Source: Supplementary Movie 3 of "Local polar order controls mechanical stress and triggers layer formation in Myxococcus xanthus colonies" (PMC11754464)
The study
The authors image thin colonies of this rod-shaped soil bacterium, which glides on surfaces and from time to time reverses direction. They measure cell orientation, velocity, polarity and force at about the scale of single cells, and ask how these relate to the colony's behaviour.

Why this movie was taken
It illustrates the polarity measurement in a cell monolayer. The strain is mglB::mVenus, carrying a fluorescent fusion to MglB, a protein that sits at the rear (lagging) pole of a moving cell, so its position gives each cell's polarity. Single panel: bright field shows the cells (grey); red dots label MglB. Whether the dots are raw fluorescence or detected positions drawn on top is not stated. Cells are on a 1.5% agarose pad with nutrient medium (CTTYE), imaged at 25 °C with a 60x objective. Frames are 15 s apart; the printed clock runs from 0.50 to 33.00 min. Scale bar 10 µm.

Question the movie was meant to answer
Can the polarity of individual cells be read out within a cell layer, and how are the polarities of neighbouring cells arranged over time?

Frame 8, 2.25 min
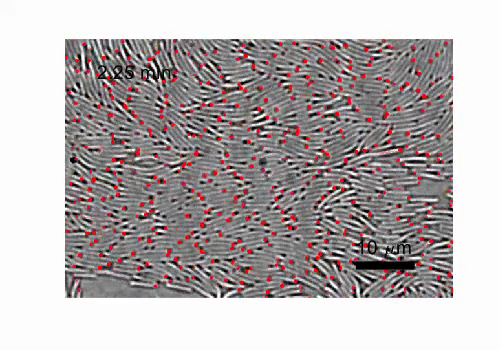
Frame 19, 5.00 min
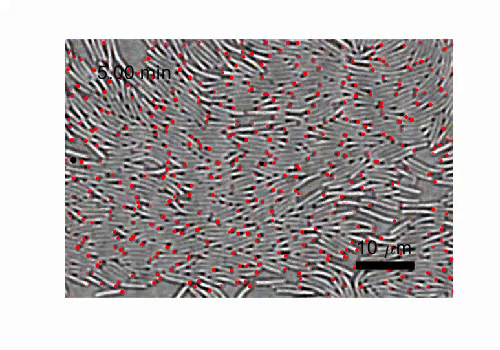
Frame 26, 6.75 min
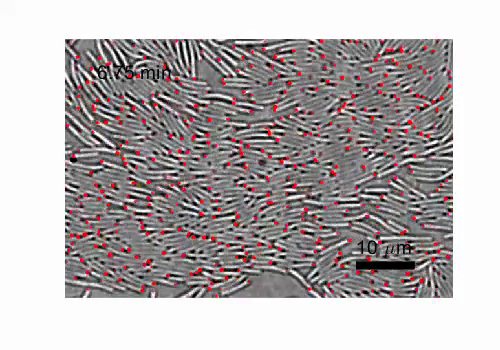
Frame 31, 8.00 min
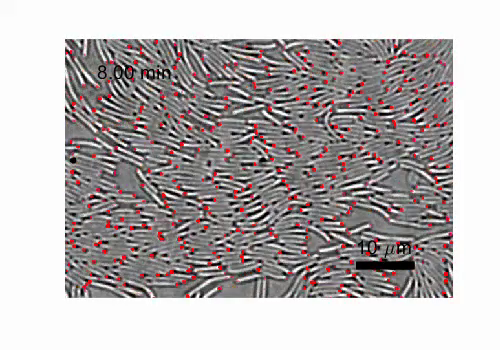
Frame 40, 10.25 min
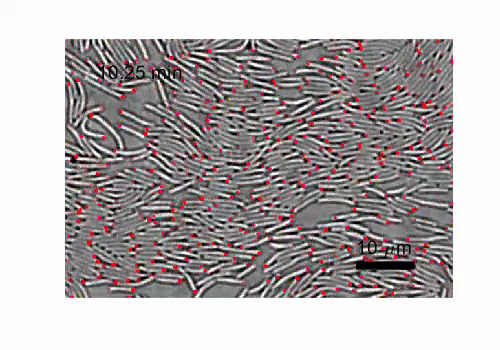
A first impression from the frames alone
Two adjacent blocked rods appear to swap MglB poles within the same half minute. Seen: one rod had slid inward and then stalled against the pack. Its MglB is on the outer end until about 5.75 min, at both ends at 6-6.25 min and only on the inner end by 6.5 min. A parallel neighbour seems to switch at the same time, and both then glide outward by about 2 µm. Established: reversals swap MglA and MglB between poles. Inference: blocked motion or side contact may trigger and synchronise reversals. Chance coincidence of two cells is an alternative.

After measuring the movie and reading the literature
Two touching blocked bacteria reverse together
In one pair of parallel gliding bacteria held up side by side at a wall of other cells, the rear-marking protein appeared at the opposite end of both within the same 15-second step and both then backed out, but one such pair is expected by chance and no cause was shown.

The causal question could not be tested here; what follows is one confirmed pair. Myxococcus cells glide with MglB at the rear and reverse by moving it to the other pole. The first reader saw two adjacent rods, held up at the edge of the pack, swap poles in the same half minute.

The observation holds for this pair, 2 of 2 cells. One rod enters from the lower right with MglB trailing and halts at about 4.0 min; its rear focus stays within about 0.5 um until 5.75 min. A second rod arrives alongside about a minute before the swap. At the first rod MglB is on the outer end to 5.75 min, at both ends by 6.25 min and on the inner end from 6.50 min. The second rod's inner focus appears in the same 15 s step. Both foci then travel outward 2.8-3.8 um with the rods. The weak point is the second rod's outer spot, near other cells' ends.

Whether blocking or contact caused or synchronised the swaps is untested. With the paper's mean reversal time of about 10 min, and assuming 300 cells with independent timing, I estimate some fifty coincident touching pairs by chance; this one was picked by eye. The isolated cell of Movie 2 also slows, shows MglB at both poles and moves off the other way in three swaps. The two-pole stage and short pause are therefore ordinary; the long halt before is not explained by this.

Population measurements are mixed. Touching candidates coincided 13 times against 10.2 +/- 2.7, and 0 against 1.1 in the strict set. Against my reading, touching candidates are commoner at lags up to 6 frames than at longer ones, though without a peak at zero, and candidate reversals follow slower motion. Stalled foci were not lost consistently more often, but slow early foci were (0.71 per min). Over half the candidates are false and the finder missed this pair, so none of these settles the matter.

The source paper shows isolated-cell reversals (Fig. 1e); no pair timing was found in the passages read, and Figs S18-S19 were read only as captions. The idea is old: contact alters reversal frequency, side contact reverses cells in a rippling model, and Kaiser proposed pairwise phasing of pacemakers.

So this is a clear example of two known reversals, most likely coincident. Faster recordings of many touching pairs, with frz mutants, are needed to go further.

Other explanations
1. Side contact synchronises the pair (about 10%). For: parallel for about 1 min, same 15 s step; in the loose and middle candidate sets touching pairs are commoner at short lags than at long ones (62.7, 56.3, 63.0, then 41.2, 38.4 per frame of lag for 0-1.25, -3, -6, -12, -24 frames; middle set 10.3, 9.8, 10.7, 5.2, 5.2), while distant pairs fall less. Against: that excess is flat out to 6 frames, not peaked at zero lag, as cells drifting apart or false calls would give; middle set 13 coincident pairs against 10.2 +/- 2.7 shuffled, p = 0.22, only 5 of 13 facing the same way; strict set 0 against 1.1 +/- 0.9. None is a firm negative, since 338 candidates compare with 181 and 214 in time-shifted controls.
2. Blocking raises reversal probability without signalling (about 10%). For: before candidate reversals median speed 2.49 in upper quartile, 1.58 um/min median, against 2.37 at all track ends and 2.58 mid-track; 23% slower than 0.7 um/min against 14% and 13%. Against: cells slow before free reversals too; focus loss below 0.5 um/min was 0.40 and 0.48 per min against 0.39-0.61 above 1.5 um/min, though 0.71 in early slow foci (0.5-1.5) favours this rival. 61 of 2117 foci stayed put for 2 min or more, 13 for 3 min or more (some may be debris).
3. Artefact (under 2%): the new foci travel with the rods for 6-8 frames.

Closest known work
Nearest: PMC3824092 (opened): Kaiser proposes that brief focal-adhesion contact brings the reversal pacemakers of two adjacent cells into phase; same hypothesis, offered as testable. PMC3459850 (passages opened): rippling model in which side-to-side contact makes one or both cells reverse, citing Mauriello et al.; population ripples, no MglB readout. PMC10803039 (passages opened): reversal frequency changes on physical contact, citing Shi 1996 and Welch and Kaiser 2001; models substrate stiffness. PMC2907295 (passages opened): MglA and MglB relocate within about 30 s at reversal, with a pause; same swap, not paired or blocked. PMC3420945, PMC3441718 (abstracts only): Frz control of switching. Left as new: only one MglB-labelled example of a coincident touching pair, with no demonstrated coupling.

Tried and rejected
Rod segmentation and linking: only 190 tracks of 8 or more frames, polarity-velocity correlation 0.07-0.46. 
Geometry-only reversal finder: 1483 events against 1303-1429 in time-shifted controls; it matched rod B's new focus to a different cell's old focus. 
Rod-supported finder: 338 against 181 and 214, strict set 109 against 39 and 43; misses the target pair, so used only as weak evidence. An earlier version printed nothing. 
Automated polarity trace of Movie 2 failed on red thresholds; its swaps were read by eye.

